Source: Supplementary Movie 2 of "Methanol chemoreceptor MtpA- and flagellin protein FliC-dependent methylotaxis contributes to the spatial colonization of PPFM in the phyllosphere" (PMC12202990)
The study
The authors study how Methylobacterium sp. strain OR01, a pink-pigmented bacterium that can grow on methanol, lives on the above-ground surfaces of its natural host plant, red perilla. They use fluorescently labelled bacteria, microscopy and cell counts, and test whether motility and chemotaxis toward methanol matter there.

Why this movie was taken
It is part of the basic description of the bacteria on leaves, made to follow live cells over time around stomata (the pores of the leaf surface). A red perilla leaf was soaked in a suspension of OR01-GFP, which is the wild-type strain carrying a GFP plasmid, and filmed 2 hours later. Green is GFP and marks the bacteria; the grey image, apparently transmitted light, shows the leaf surface. There is a single panel, filmed by confocal microscopy for 77 s and shown at 1x speed. No clock is printed; the file has 775 frames, of which only about 196 are distinct, so many frames repeat. Scale bar 20 µm.

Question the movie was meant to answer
What do individual bacteria on the leaf surface do around the stomata over about a minute: do they move or stay put, and if they move, where do they go?

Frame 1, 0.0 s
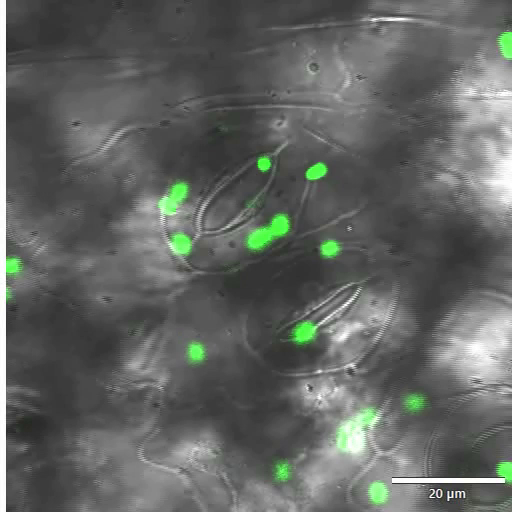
This is the epidermis of a red perilla leaf, where pairs of guard cells border stomatal pores that let gas in and out between neighbouring pavement cells. In plants generally, growing cell walls release methanol when pectin is demethylated, and much of it leaves through stomata, so a pore could be a local source of carbon and energy for Methylobacterium, which oxidises methanol. Methylobacterium can swim with a flagellum, and the film asks whether OR01 cells use that ability around stomata or simply sit where they landed, two hours after the leaf was soaked in bacteria.

Two stomata are in view, the upper with a widely parted, lens-shaped outline and the lower with a narrower slit, though the outline may be the outer cuticular ledge rather than the true aperture. GFP marks roughly fifteen bacteria or small groups. Several lie on the upper guard cells or along their outer border, one sits just inside the tip of the pore outline, and another at one end of the lower slit; others are scattered over pavement cells, some along cell junctions. A faint GFP patch on the upper pore's rim may be a bacterium out of focus or passing through. One frame cannot separate attached from swimming cells, nor show that stomata attracted them.

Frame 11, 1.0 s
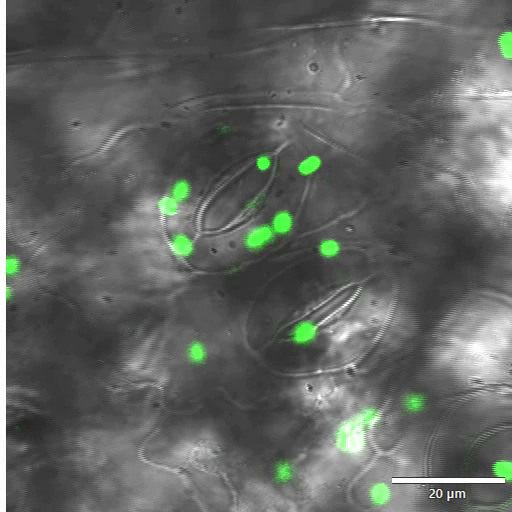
Over this first second most OR01 cells hold their places on the leaf while a few shift slightly, so the population already looks mixed: some probably attached, others loose in the water film. The clearest mover is the elongated bacterium beside the upper stoma, which advances steadily about 1.7 µm, roughly toward the nearby end of the pore. It travels mostly sideways to its long axis, unlike a rod driven lengthwise by a flagellum, so Brownian motion, drift or pivoting on a tether are as plausible as slow swimming.

On the guard cell below the pore, one of two touching bacteria edges away by just under 1 µm while its partner stays, which suggests two separate cells rather than a dividing one. The bacteria just inside the upper pore tip and at the lower slit barely move.

The faint GFP-channel patch on the upper rim also stays put, making a passing bacterium unlikely; it may be an out-of-focus cell or wall autofluorescence.

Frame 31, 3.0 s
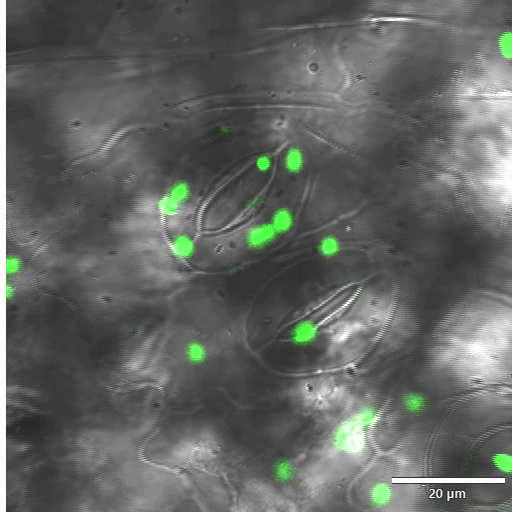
The elongated OR01 cell beside the upper stoma keeps closing on the pore, covering roughly another 2.7 µm in 2 s, and its centre now lies about 3 µm from the rim. It turns by about 60° on the way, from oblique to nearly upright, while still travelling largely side-on. Such a sustained approach makes random jitter alone less likely, and the continuing translation argues against pivoting on a fixed tether. Slow swimming hindered by the surface or drift in the water film both remain possible, and one track cannot show chemotaxis.

On the lower guard cell, the bacterium that had edged away shifts about half a micrometre back toward its partner, so the earlier separation was probably jiggling and says little about whether the two are dividing. Movements this small need no flagellum: in the study's companion film on glass, non-flagellated ΔfliC cells jostle by roughly 1 µm within half a second. A non-fluorescent granule also shifts within the guard cell outline, but it may be an organelle of the plant cell and so says nothing about the water film. The cells at the pore tip and lower slit stay put, consistent with attachment or trapping.

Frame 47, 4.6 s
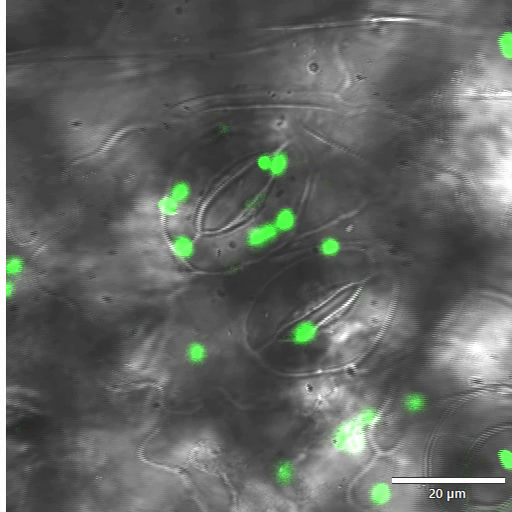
The travelling OR01 cell reaches the end of the upper stomatal pore, crossing another 2.8 µm or so in 1.6 s until its fluorescence overlaps the outline of the rim and touches the bacterium just inside the pore tip. It covers more ground in the second half than the first, so nothing suggests it brakes as it nears the pore. Its average speed, near 1.7 µm/s, is slow compared with the tens of micrometres per second of many freely swimming bacteria, and the cell still moves largely side-on. That fits hindered swimming or local drift. Its neighbours do not move along with it, which argues against a uniform current, although attached cells would resist one.

The touching signals show proximity, not adhesion: the cells could lie at different depths. The pore-tip bacterium hardly moves. On the lower guard cell, the loose bacterium shifts outward again by about 0.5 µm, supporting jiggling in place.

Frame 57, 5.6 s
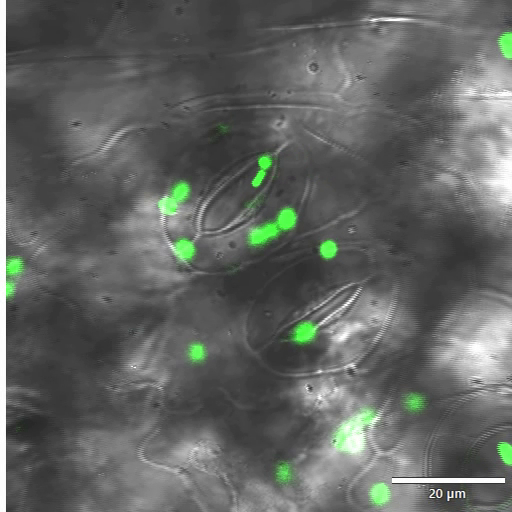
The travelling OR01 cell does not stop at the pore rim: it crosses it and now lies inside the upper stoma's outline, about 4 µm further on after 1 s. It first overlaps the resident pore-tip bacterium, then emerges on the other side while that cell stays put, so their contact was a passage, not lasting attachment.

The traveller now appears as a sharp, narrow rod about 3 µm long, as crisp as its neighbour, so it has probably changed depth into the focal plane. Whether it has descended into the pore is not resolved. Its pace has more than doubled, and its latest displacement runs along its long axis. Both favour flagellar swimming over drift, and the earlier "side-on" impression may have come from a tilted, out-of-focus cell. A local flow into the pore remains possible, and one entry does not demonstrate chemotaxis toward methanol.

Other bacteria shift by roughly half a micrometre or less, consistent with jiggling.

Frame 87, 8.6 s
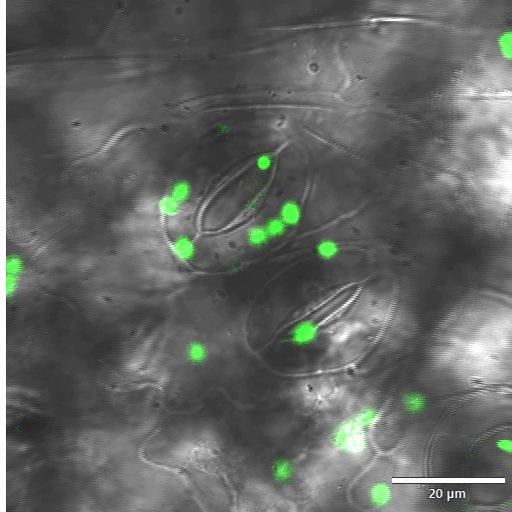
The travelling OR01 cell disappears from view inside the upper stoma's outline, probably by going down into the pore. Its sideways progress slows to about 2 µm in 1.5 s while its rod outline shortens, then it fades to a faint spot and is gone by about 7.6 s. That sequence fits a rod tipping toward end-on and leaving the focal plane; bleaching is unlikely, since its neighbours stay bright. It was blurred outside the pore, sharp at the rim and then lost, as expected for a cell crossing the plane inward. However, one optical section cannot exclude a move outward, show how far it went or separate swimming from flow.

The pore-tip resident stays put. On the lower guard cell, the loose bacterium moves outward about 1 µm, and its elongated partner resolves into two spots. The earlier "two bacteria" may therefore be three, or two with one dividing; a few seconds is too short for division itself, so wobble or tilt probably revealed this.

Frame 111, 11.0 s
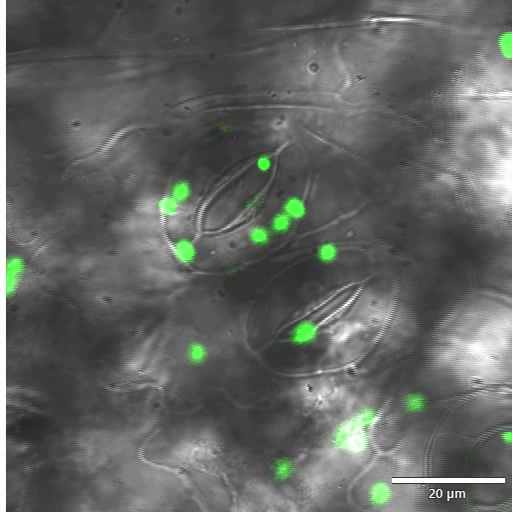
Most OR01 cells around the stomata are now holding station, and the traveller has not reappeared within the upper stoma's outline. Its 2.4 s absence suggests a lasting change of depth, still probably down into the pore, although one optical section cannot confirm that.

The clearest change is on the lower guard cell, where the middle and outer bacteria creep along together by about 1.3 µm, mostly in the second half of the interval, while the inner one barely shifts. The spacing between the moving two stays near 3.5 µm, and the gap to the inner cell widens to about 4.6 µm. This makes three bodies more likely and weakens the earlier idea that the inner two were a dividing pair; the middle and outer cells may instead be linked or sharing a local push.

Creeping is not special to stomata. A bacterium at the field's edge, far from both pores, has now covered about 6 µm since the start at roughly 0.5 µm/s, in broadly the same direction as the creeping pair. A slow drift of the water film could therefore contribute to both.

The bacterium between the stomata shifts about 0.6 µm and looks rounder, probably a rod tilting. The pore-tip and lower-slit residents stay put, still consistent with attachment or trapping.

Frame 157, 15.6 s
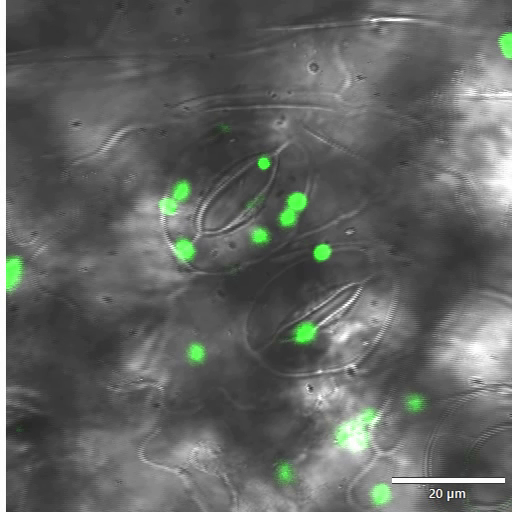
The OR01 population stays mostly anchored, but two bacteria on the lower guard cell of the upper stoma creep another 1.1-1.5 µm along it, away from the inner one. The outer cell leads, stretching their spacing from about 3.5 to 4.1 µm, and the middle cell then follows and closes it again after about 14 s. This lead-and-follow pattern suggests a flexible link, perhaps sticky surface polymer or an incompletely separated pair, more than a shared push, though independent jiggling could mimic it. At roughly 0.3 µm/s, it is unlike free swimming and carries them along the guard cell, not into the pore. The inner cell stays, leaving a gap of nearly 6 µm and further weakening the dividing-pair idea.

The bacterium between the stomata slides about 1 µm and sharpens, so it has probably changed depth slightly. The creeping cell at the field's edge shrinks and disappears by about 12 s, having moved out of view or out of focus. The pore-tip and lower-slit residents hold, and the traveller remains absent.

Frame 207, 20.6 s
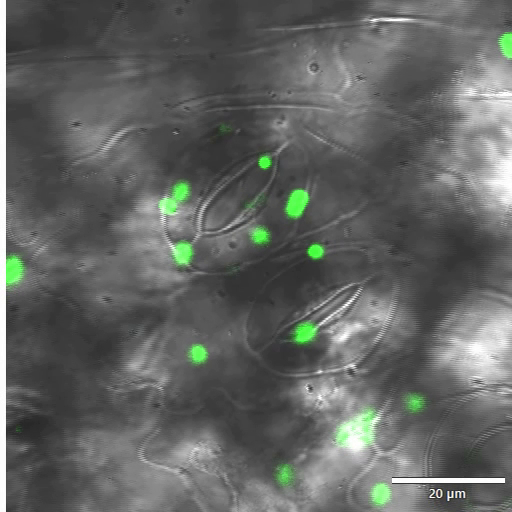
The two creeping OR01 cells on the lower guard cell of the upper stoma stop advancing and close up. The outer cell nearly holds its place while the middle one catches up, and by 17.3 s their GFP signals merge into a smooth, rod-like body about 5 µm long that lasts to the end of the interval. The pair has probably come into contact, or partly overlapped in depth. This continues the lead-and-follow pattern and favours a flexible link, though the bright, blurred signals hide any gap between them. An incompletely separated pair remains possible; fusion is not a realistic reading.

The bacterium between the stomata holds until about 18 s, then slides just over 1 µm along the outer border of the lower stoma, becoming rounder and more compact. That suggests loose, intermittent contact with the surface and a slight tilt or depth change; at about 0.5 µm/s, it need not be swimming. Its path does not lead directly to the pore.

The pore-tip and lower-slit residents hold, and the traveller has not reappeared, so no second entry is seen.

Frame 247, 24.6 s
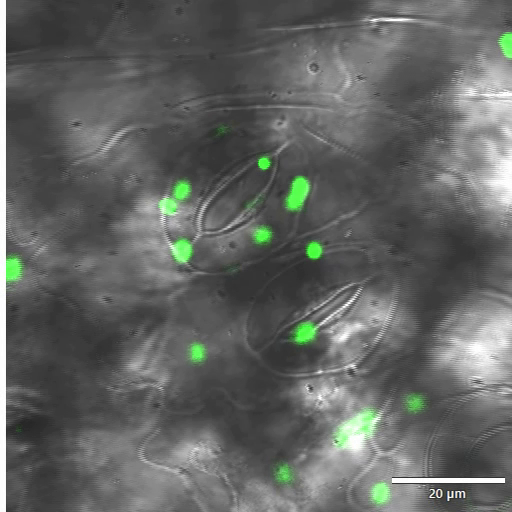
The joined pair of OR01 cells on the lower guard cell of the upper stoma starts creeping again, so the stop noted earlier was only a pause. The shared body moves about 1.8 µm along the guard cell in 4 s, roughly 0.45 µm/s. Its outer end leads by about 2.3 µm and its rear follows by about 1.3 µm, so the body lengthens from about 5 to 6 µm and a slight waist appears. The waist supports two cells in contact rather than one rod, and their shared movement strengthens the case for a physical link, whether sticky polymer or incomplete separation.

The push could come from hindered flagellar motion or a small local flow. The inner bacterium shifts only about 0.4 µm, so any flow would have to be local or too weak to move an attached cell. The pair still runs alongside the pore rather than into it.

The pore-tip and lower-slit residents hold, the bacterium between the stomata barely shifts, and the traveller stays absent.

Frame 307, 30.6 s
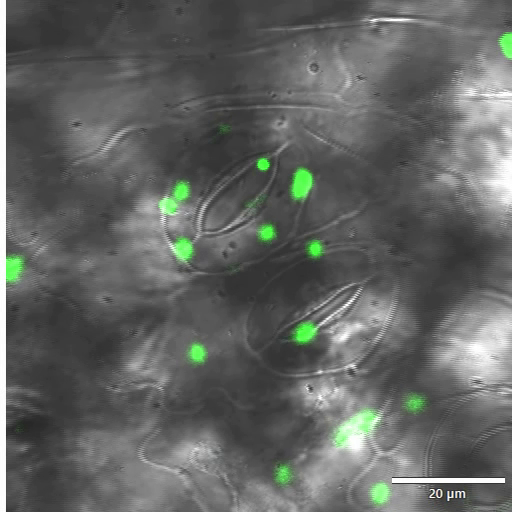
The linked OR01 pair on the lower guard cell of the upper stoma keeps creeping along the cell, near its outer border, for another 1.8 µm or so. At about 0.3 µm/s, it is slower than before. Both ends first advance at similar rates while the body turns more upright. In the last second the rear closes up by about 0.7 µm while the front barely moves, making the body shorter and broader. This third stretch-and-close cycle adds support for a flexible link, with the rear cell probably swinging beside or beneath its partner. Its path still bypasses the pore.

The inner bacterium is not as fixed as earlier notes implied: it shifts about 0.8 µm toward the pair, mostly by 27.6 s, then holds. It may be loosely tethered or nudged by a small local flow.

The bacterium between the stomata barely moves but appears smaller, probably through slight tilt or defocus. The pore-tip and lower-slit residents hold, with no new entry into either pore.

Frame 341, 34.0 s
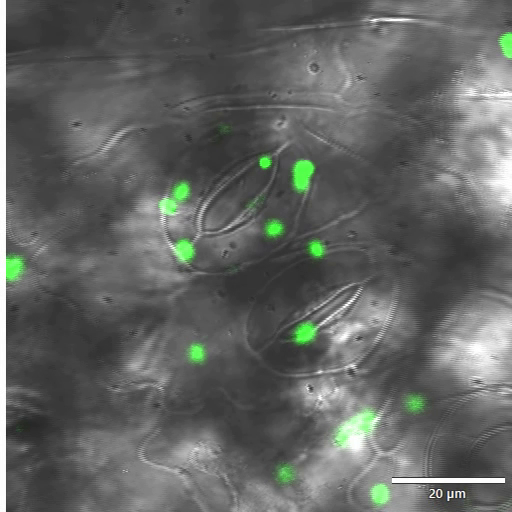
Slow creep now involves all three OR01 cells on the lower guard cell of the upper stoma. The linked pair advances steadily by about 1.5 µm (roughly 0.45 µm/s), with front and rear keeping pace, and a clear waist returns between a broader leading part and a narrower rear, again fitting two cells in contact. The inner bacterium also moves about 1.5 µm, nearly half of it in the last 0.6 s, so it is loosely held at most, not an anchored reference as earlier notes treated it.

Its distance from the pair stays near 10.6 µm, and the pore-tip resident shifts about 0.5 µm the same general way. This makes a weak local flow more plausible than I allowed before. However, the inner cell and pair move in somewhat different directions, and cells on the stoma's far side hardly shift, so independent hindered motility remains possible. The three creeping cells still pass alongside the pore, and no bacterium enters either one.

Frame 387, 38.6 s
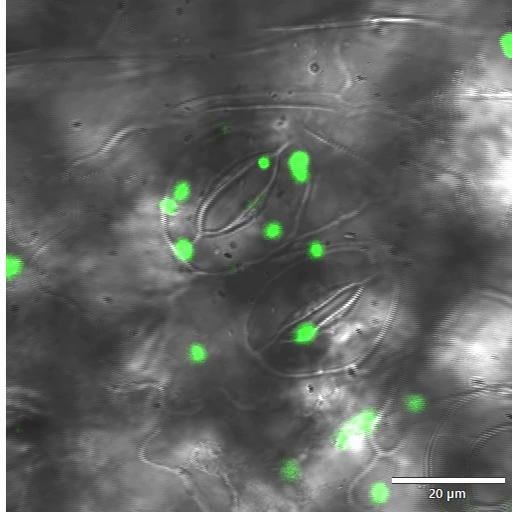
The linked pair of OR01 cells on the lower guard cell of the upper stoma keeps creeping, about 1.6 µm in 4.6 s (roughly 0.35 µm/s), and stays a waisted body near 6 µm long. Front and rear move together while the body swings by some 15-20°, so two joined cells are probably being carried or pushed as one unit, with no new stretch-and-close cycle. Its course bends slightly toward the pore's end, bringing its leading part to roughly 4 µm from the rim, but it has not entered, and a small curve is not evidence of chemotaxis.

The inner bacterium does not follow: it shifts about 0.4 µm the other way, widening their separation by around 1.5 µm. This argues against a flow shared by both, but not against a very local one or against the inner cell being held. Nor does this slow pace point to flagella: in the study's companion film, E. coli on a leaf creep at about 0.3-0.7 µm/s, mostly in one common direction, as expected for drift in the film.

The pore-tip and lower-slit residents hold, still consistent with attachment or trapping. The traveller remains absent.

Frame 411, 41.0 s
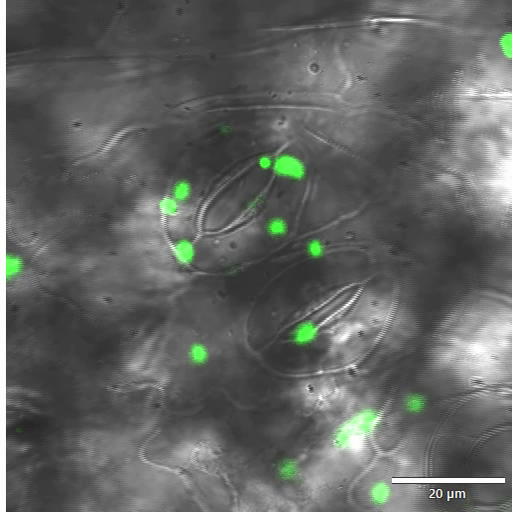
The linked OR01 pair abruptly turns toward the upper stomatal pore, so my earlier reading that its path bypassed the pore no longer holds. It barely moves until about 39.8 s, then swings by roughly 65-70° in 1.2 s. Its broad leading part advances some 2.5 µm while the narrow rear lags at about 1 µm, leaving the front over the rim and within about 1 µm of the pore-tip resident. The waist becomes less clear, as expected if the pair tilts or the cells overlap.

This pause, pivot and faster advance fits flagellar motility with the rear briefly held by the surface, or release from a weak attachment. The inner bacterium moves about 1 µm in a different direction and the resident hardly shifts, so a shared current is unlikely, though a local flow at the pore is possible.

This is the same end of the pore where the traveller entered. Two approaches hint at a preferred site, but do not establish chemotaxis, and the pair is not yet clearly inside.

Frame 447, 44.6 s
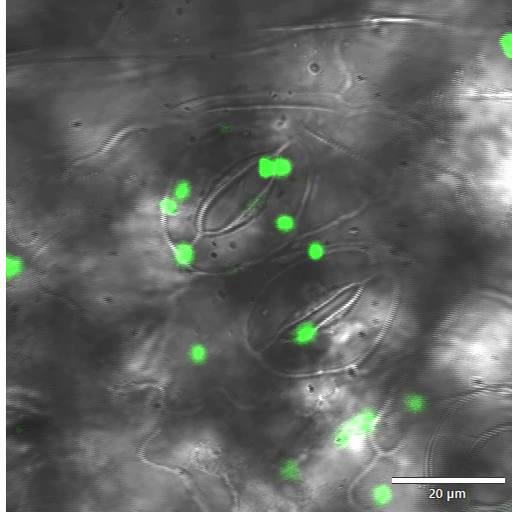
The linked OR01 pair works its way over the rim of the upper stoma in two steps, and its front now lies within the pore outline. First the front stalls against the pore-tip resident while the rear closes up about 2.4 µm, mostly after 42.2 s, and the pair bunches into a compact body about 4 µm across. Then, in the last 0.6 s, a lobe shifts about 2 µm onto the resident's position while the rear holds. This repeats the stretch-and-close cycle and fits a flexible link, with the front probably held briefly by the rim or the resident. The resident is hidden in the overlap, so its own displacement could contribute, and a descent into the pore is not shown.

The inner bacterium creeps about 1.6 µm farther along the guard cell but does not turn toward the pore. A second arrival at the same pore tip strengthens the hint of a preferred site, but wall shape or local flow could guide cells as well as methanol.

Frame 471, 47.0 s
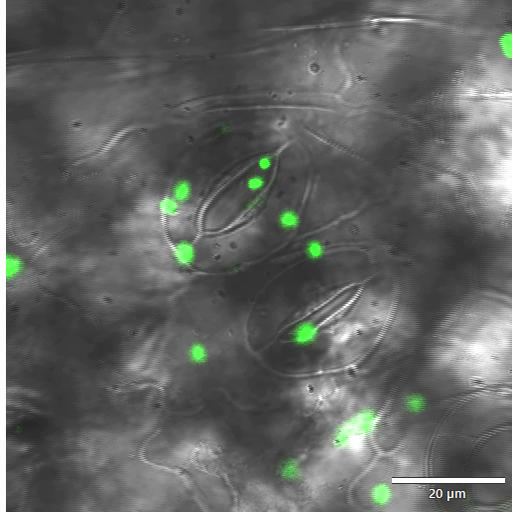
The linked OR01 pair completes its entry into the upper stoma's outline, the second such entry in the film, again at the same pore tip. By 45.0 s the earlier lobe resolves into two small, sharp bodies: the resident, still in place, and the pair's front cell beside it. The broad, blurred rear waits on the rim, confirming at least three cells. The front has thus crossed alone, more than 4 µm ahead of the rear, so any link between them is loose or already broken. After about a second's pause the rear jumps some 2.2 µm inward by 46.0 s, then is no longer visible outside. Only one crisp, short body joins the resident at 46.6 s, and it moves another 1.3 µm along the pore by 47.0 s.

One partner has therefore probably left the focal plane, likely downward, though the pair could be stacked in depth; which cell remains visible is unclear. The rear's jump, at least 4 µm/s, falls within a single half-second imaging step. It is compatible with flagellar swimming after release from a brief hold, or with suction or local flow. The inner bacterium meanwhile creeps about 0.8 µm along the guard cell, without entering the pore.

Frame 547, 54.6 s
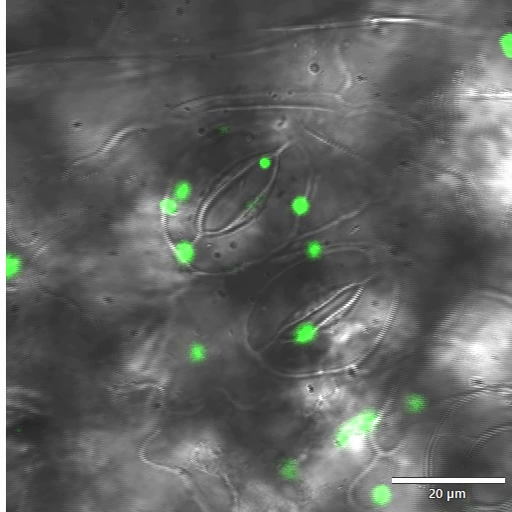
The last visible cell of the linked OR01 pair leaves view inside the upper stoma's outline, so all three bacteria that entered have now been lost there. By 48.0 s it has faded to a blurred spot about 1.5-2 µm farther along the pore, and from 49.0 s only a barely detectable haze is left; none reappears or is seen coming back over the rim. Like the first traveller, it probably went down into the pore: its neighbours stay bright, which argues against bleaching. Three losses at one place make inward passage more convincing, though depth and destination remain unseen, and swimming and local flow are not separated.

The inner bacterium on the lower guard cell shifts less than 1 µm until about 49.5 s, then creeps near the guard cell's outer border at roughly 0.5 µm/s, covering about 3.5 µm overall. It turns from crosswise to lengthwise as it goes. Both hindered flagellar motility and passive turning of a rod in a slow film current could do this, and it has not turned toward the pore. The pore-tip and lower-slit residents hold.

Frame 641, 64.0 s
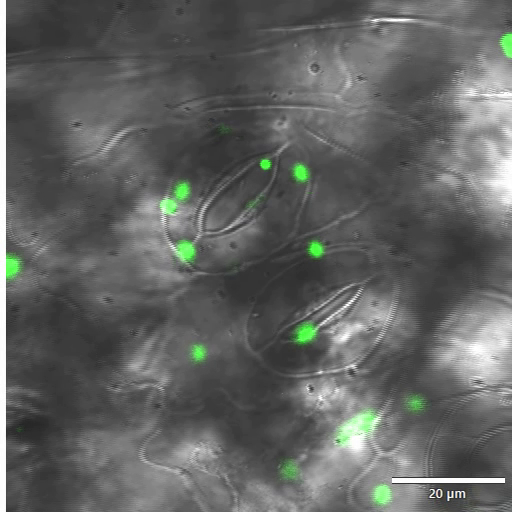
The remaining mobile OR01 cell on the upper stoma's lower guard cell, the "inner bacterium" of earlier notes, now creeps along the guard cell's outer border toward the end of the pore where three others vanished. It first sidesteps about 1.4 µm away from the pore, then advances at an uneven 0.5-1.2 µm/s, ending nearly 6 µm from its start. In the last 1.6 s its course bends poreward, leaving it about 5 µm from the pore's tip, roughly half its earlier distance, but still outside.

Its outline alternates between rounded and elongated, probably as a rod tilts and turns. Changing heading while neighbours hold rules out one uniform current carrying every cell. It does not prove self-propulsion, because the neighbours may be attached and a slow film flow can curve around the stoma. It broadly follows the linked pair's route, so the groove along the guard cell border may guide cells, perhaps as well as methanol.

The pore-tip and lower-slit residents hold, and none of the lost cells reappears.

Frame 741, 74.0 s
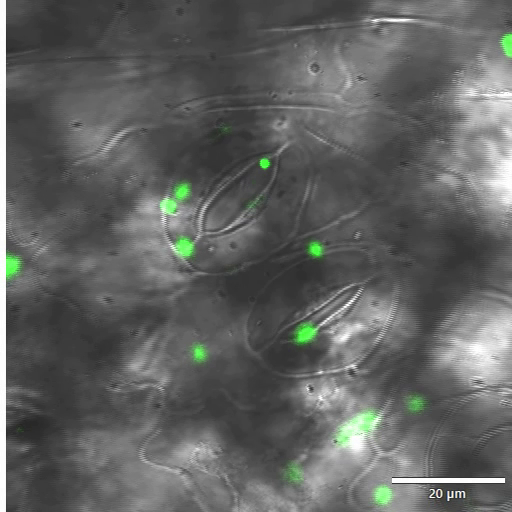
A fourth OR01 cell passes into the upper stoma's outline at the same pore tip and is lost there, so every bacterium that had been creeping along the lower guard cell has now gone the same way. It leaves the border and heads across the guard cell, speeding up from about 1 to 2.4 µm/s, and touches the pore-tip resident by 67.0 s. It then waits on the rim for about 1.5 s, overlaps the resident at 69.0 s, and by 69.6 s is a sharp, small rod just inside the pore. At 70.6 s only a faint spot remains, about 3 µm farther along, and by 71.0 s it is gone. The resident, still bright, did not hold it.

Blurred outside, sharp at the rim and then lost, it repeats the first traveller's sequence, as expected for a cell descending through the focal plane. Four successive losses make inward passage at this tip the likeliest reading. The acceleration toward the pore suits flagellar motility but also a flow drawn into it, and wall shape could funnel cells. Methanol attraction is plausible but untested here. Nothing has entered the narrower lower pore, whose resident holds, like most other bacteria, so mobile and attached cells coexist.

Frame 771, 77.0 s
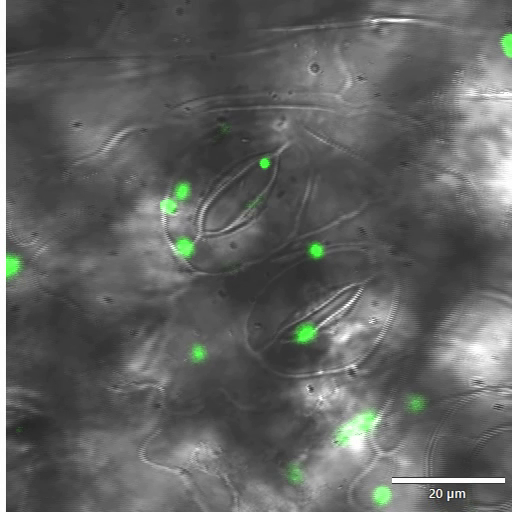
The remaining OR01 cells around the stomata stay essentially where they are in these last 3 s, and none of the four bacteria lost inside the upper stoma's outline reappears. The bacterium between the stomata wavers by about half a micrometre. A small non-fluorescent granule in the lower guard cell still moves, but it stays within that cell's outline and may be an organelle, so it does not show whether the water film is fluid. The stillness of the pore-tip and lower-slit residents still points to attachment or trapping. The faint GFP-channel patches beside the upper stoma and on its pore rim are not new arrivals; they have sat in place since early in the film and may be wall autofluorescence.

Over the film, most bacteria stay put, while a mobile minority reaches one end of the wider pore and probably goes in. The slow creeping alone could be drift, but the pauses, turns and bursts of several micrometres per second near the pore are plausibly flagellar. Whether cells swim in or are drawn in, and whether methanol, wall shape or flow guides them, needs non-motile and chemotaxis-deficient strains.

